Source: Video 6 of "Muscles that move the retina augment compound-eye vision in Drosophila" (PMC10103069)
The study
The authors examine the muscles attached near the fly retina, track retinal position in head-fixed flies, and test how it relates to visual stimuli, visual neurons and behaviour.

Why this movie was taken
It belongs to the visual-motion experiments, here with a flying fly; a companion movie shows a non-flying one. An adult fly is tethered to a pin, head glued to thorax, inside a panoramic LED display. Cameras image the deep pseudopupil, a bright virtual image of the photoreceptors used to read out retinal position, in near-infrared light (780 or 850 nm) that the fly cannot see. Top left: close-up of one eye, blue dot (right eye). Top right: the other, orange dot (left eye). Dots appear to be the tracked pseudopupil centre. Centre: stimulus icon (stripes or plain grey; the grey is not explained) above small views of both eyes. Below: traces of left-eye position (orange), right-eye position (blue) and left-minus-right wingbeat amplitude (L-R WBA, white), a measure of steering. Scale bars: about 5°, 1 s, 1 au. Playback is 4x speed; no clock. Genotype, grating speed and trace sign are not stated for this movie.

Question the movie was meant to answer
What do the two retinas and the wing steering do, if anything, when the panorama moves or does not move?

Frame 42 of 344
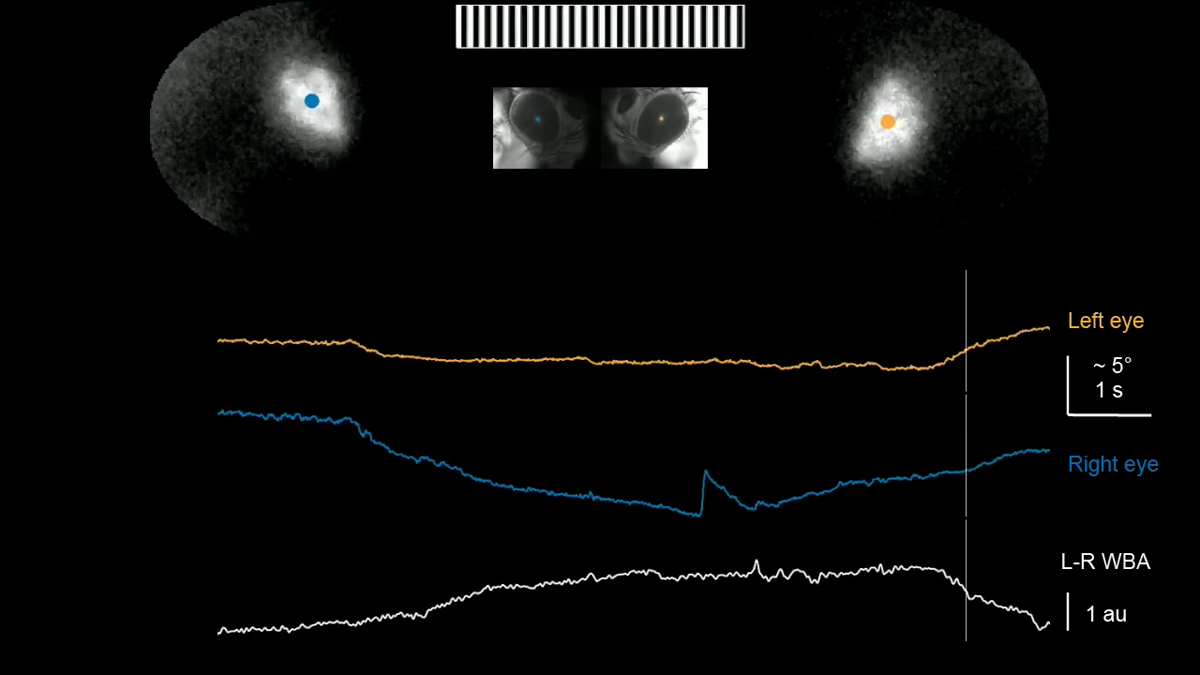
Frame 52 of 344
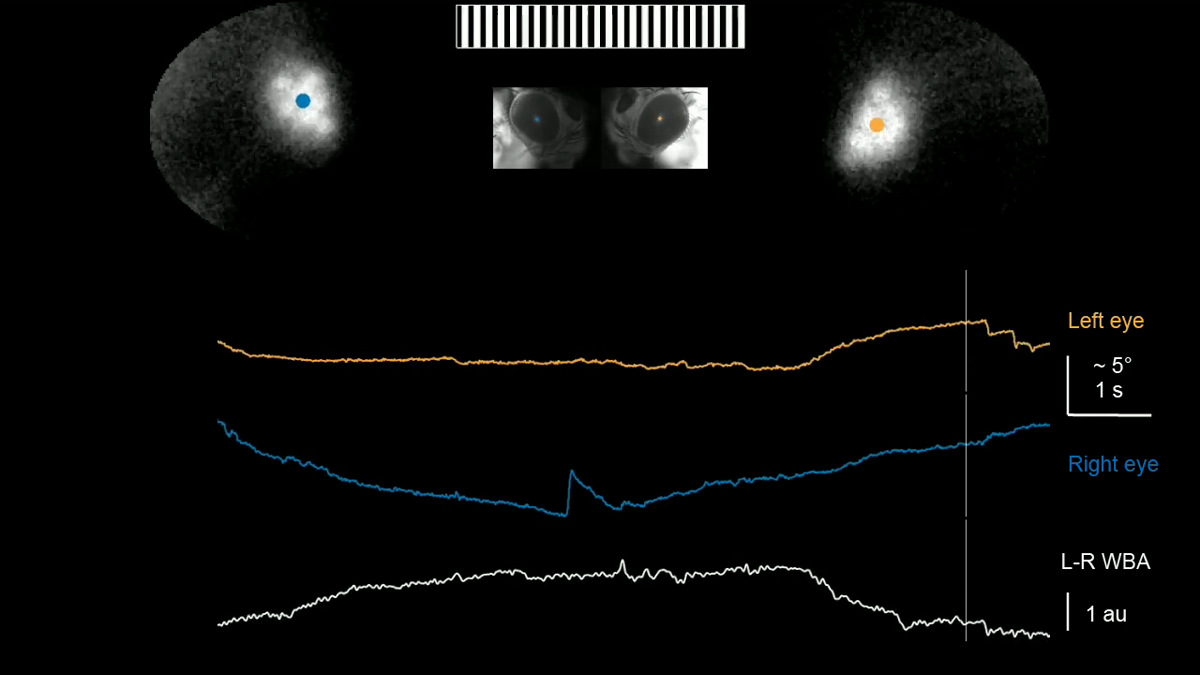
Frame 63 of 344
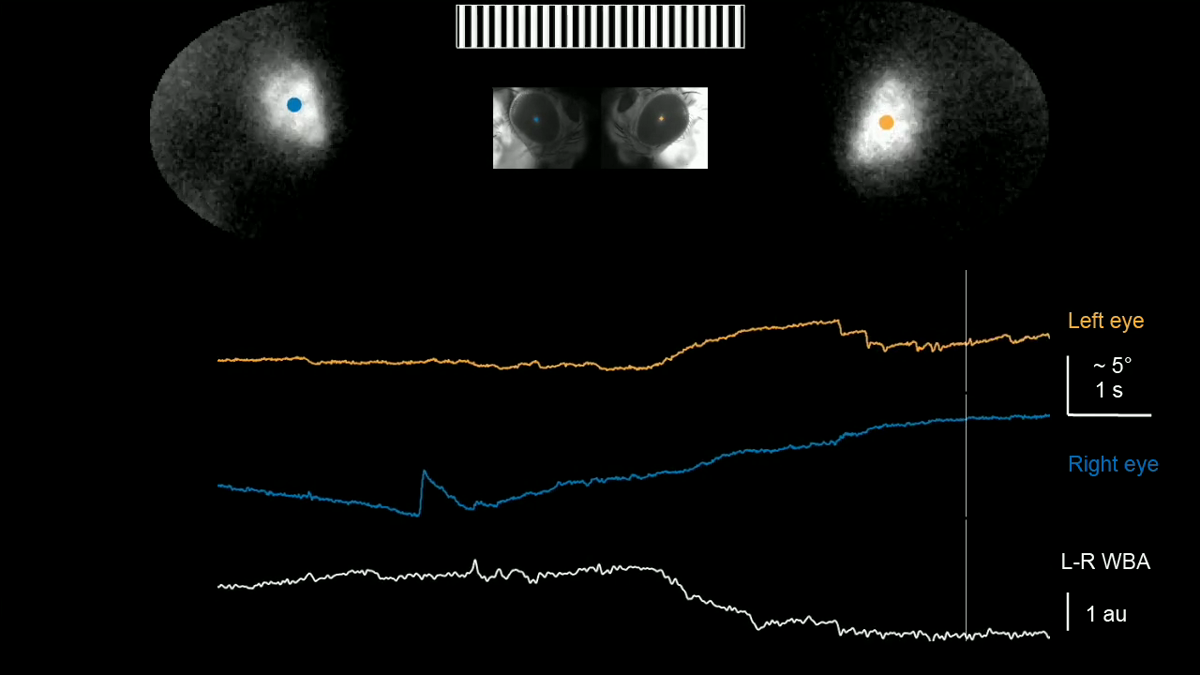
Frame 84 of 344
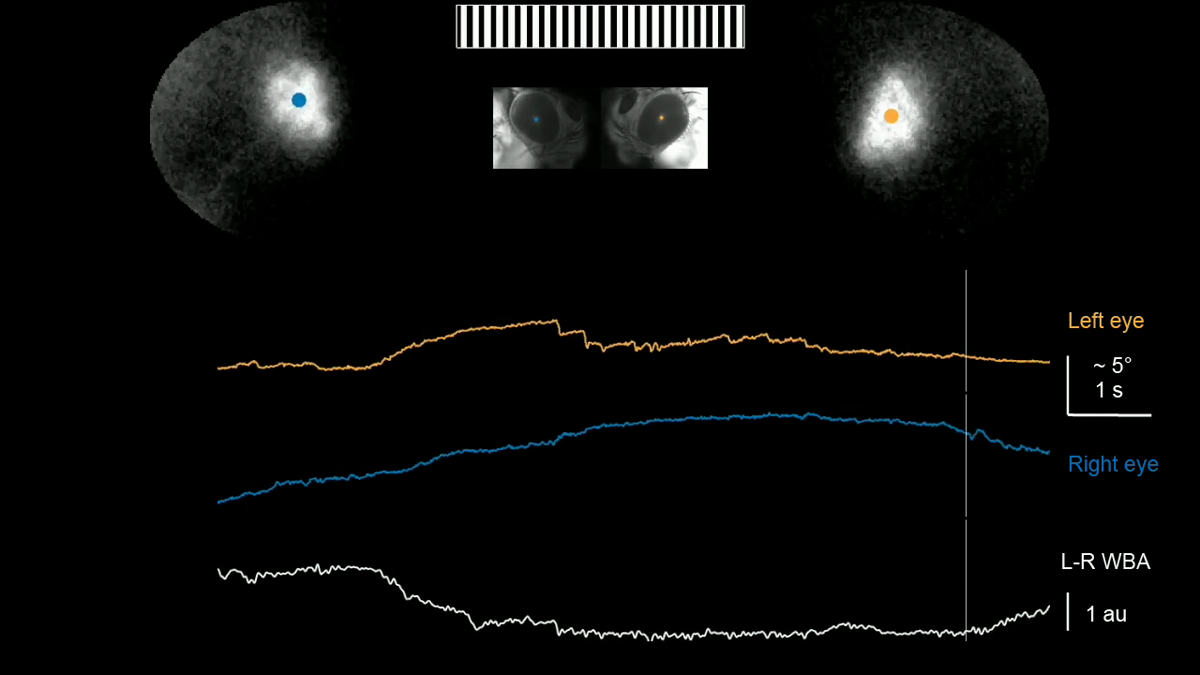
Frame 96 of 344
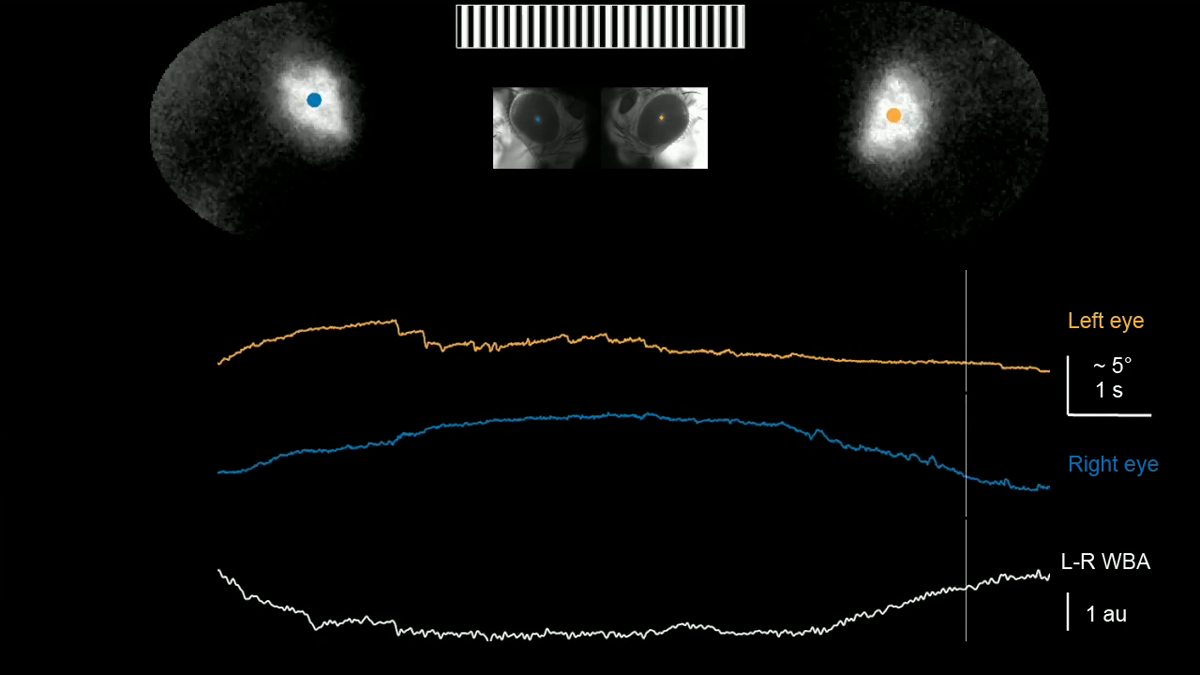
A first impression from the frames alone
Coupling between right-eye resets and the wings changes during the flight, from none or brief spikes to dips shaped like the retinal movement. Seen: the roughly 3.5° right snap around frames 20-30 has no clear simultaneous wing dip. Around frames 197-206, small right resets come with brief wingbeat rises. In frames 265-285, each large right reset coincides with a fall in wingbeat difference, and the first two dips recover as the retina slides back, so the wing trace looks like an inverted copy of the retinal trace. A further right outward step with a wing dip occurs around frame 295 under grey. The late resets also look more rounded than the early sharp one. Inference: the persistence in grey argues against image slip from the retinal jump as the cause. A gaze-linked steering command, or a different reset type, may have become engaged later in flight.

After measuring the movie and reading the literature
One late bout links eye resets to steering
In one tethered flying fly, five of six right-retina resets in a single late bout came with a sharp change in wing steering, while none of six early resets did, and most resets elsewhere in this movie and in another flying-fly movie left the wings nearly unchanged.

When stripes move around a flying fly, its retina slides along and now and then jumps back. Do the wings join in? The first reader saw that they did not early in this movie and did later.

The observation holds. I rebuilt the full traces and checked them against the tracked dots. A wing fall of at least 0.25 au accompanies 0 of 6 early and 5 of 6 late right-eye resets. The largest early reset, 3.5 deg, has none; a 3.1 deg late reset has -0.51 au. The other eye is nearly still, so this is not body movement. But all six late events belong to one bout in one fly. The permutation p of 0.004 treats them as independent and overstates the case for a lasting change.

I tested three stronger claims, and they failed. Slower resets seemed to be the coupled ones, but across nine large resets the relation is not significant (rho -0.61, p 0.08), and it is absent for left-eye resets and in Video 8. If gaze and wings shared a simple rule, left-eye resets should raise the wing signal; only 5 of 17 do, with one clear case each way (frames 251 and 236). In Video 8, a flying fly with retinal saccades up to 5.7 deg, 0 of 34 saccades carried a wing change of 0.25 au in the predicted direction (all). Resets without steering are therefore the usual case in what I could count, and the late bout is the exception.

The direction of the dips still says something. By the paper's account a retinal jump produces visual motion in its own direction, so these outward jumps should strengthen rightward steering. The wings turned left. Image slip is therefore an unlikely cause, and one fall occurs under grey. A brief leftward turn issued together with the reset is the best account, at about even odds. A motor copy reaching the optomotor pathway has the right sign too, but should have appeared with the early resets. Neither cause was tested, and the 100 Hz camera and possibly smoothed wing trace cannot show which leads.

The paper plots wing steering triggered on these counter-saccades (Extended Data Fig. 3b). The mean effect is small and single trials scatter both ways; I found no discussion of it in the passages read. Head saccades linked to wing saccades are known in flies. What remains is a single-bout example of a known kind of linkage, with an obvious test in the authors' 122 saccades.

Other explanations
1. Image slip drives the wings (about 8%). Against: a leftward retinal saccade gives leftward visual motion (Extended Data Fig. 8), so an outward right-eye reset adds rightward motion and should raise L-R WBA; it fell in 5 of 6. W-up epochs are rightward motion. One fall is under grey. For: the brief upward ticks at 194 and 196 have the slip sign.
2. Efference copy to the optomotor pathway (about 15%). For: Extended Data Fig. 8c shows small HS/VS changes of opposite sign to slip, largest relative to slip in dark or uniform light; that would lower rightward steering, the observed sign, and would persist in grey. Against: it should accompany early resets of equal size; it did not.
3. Waning of the rightward turn in that epoch, with retina and wings relaxing together (about 20%). For: steering is irregular there. Against: sharp time-locked falls.
4. Coincidence (about 7%). Falls of this size also occur without resets, mainly at leftward motion onset. Against: 5 of 6 in one bout.
5. Tracking artefact or optical crosstalk (below 5%): other eye nearly still, bandpass filter on wing photodiodes, no wing deflection at the largest reset.
6. Amplitude or wing baseline: not the cause; 3.54 deg gives 0.00 and 3.07 deg gives -0.51, with overlapping starting values.

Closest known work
PMC10103069 (source, opened): nearest; same preparation and the saccade-triggered wing average. What is left as new is only that one bout has 5 of 6 resets with clear dips while similar resets in the same fly have none.
PMC10769041 (opened, passages): models saccades as resets in fly flight and states head saccades are linked to wing saccades; head and body, not retina.
PMC9262929 (opened, passages): nystagmus-like head movements in blowflies, flexibly performed; no retinal or wing measurement.
PMC7618497 (abstract only): zebrafish saccade types, including optokinetic fast phases and gaze shifts coordinated with body turns.
PMC4126468 (abstract only): review of fly retinal micro-movements.

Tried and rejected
Results against my reading: rise time as the sorting variable (p = 0.08, not replicated in left eye or Video 8); frame 209 slow (86 ms) without dip; Video 8 frame 255, rise 145 ms, +0.14; same-direction gaze rule (5 of 17 left-eye resets; Video 8 right eye 7 of 13; Video 8 left eye 17 of 22 rows by sign, but all below 0.25 au); late reset 289 with no dip; frame 236 against the rule. Right-eye outward steps with wing falls also occur early in leftward epochs (frames 132, -0.25; 217, -0.65), but near motion onset, when both track, so they are uninformative.
Also rejected: dot-trace misalignment, body motion, different vertical path (1-2.5 px in both groups), amplitude and baseline. A gradual trend cannot be fitted: the epoch at frames 83-114 has only small resets. Lead or lag not resolved. First stitching too coarse. Searches found no retinal-wing coupling paper.

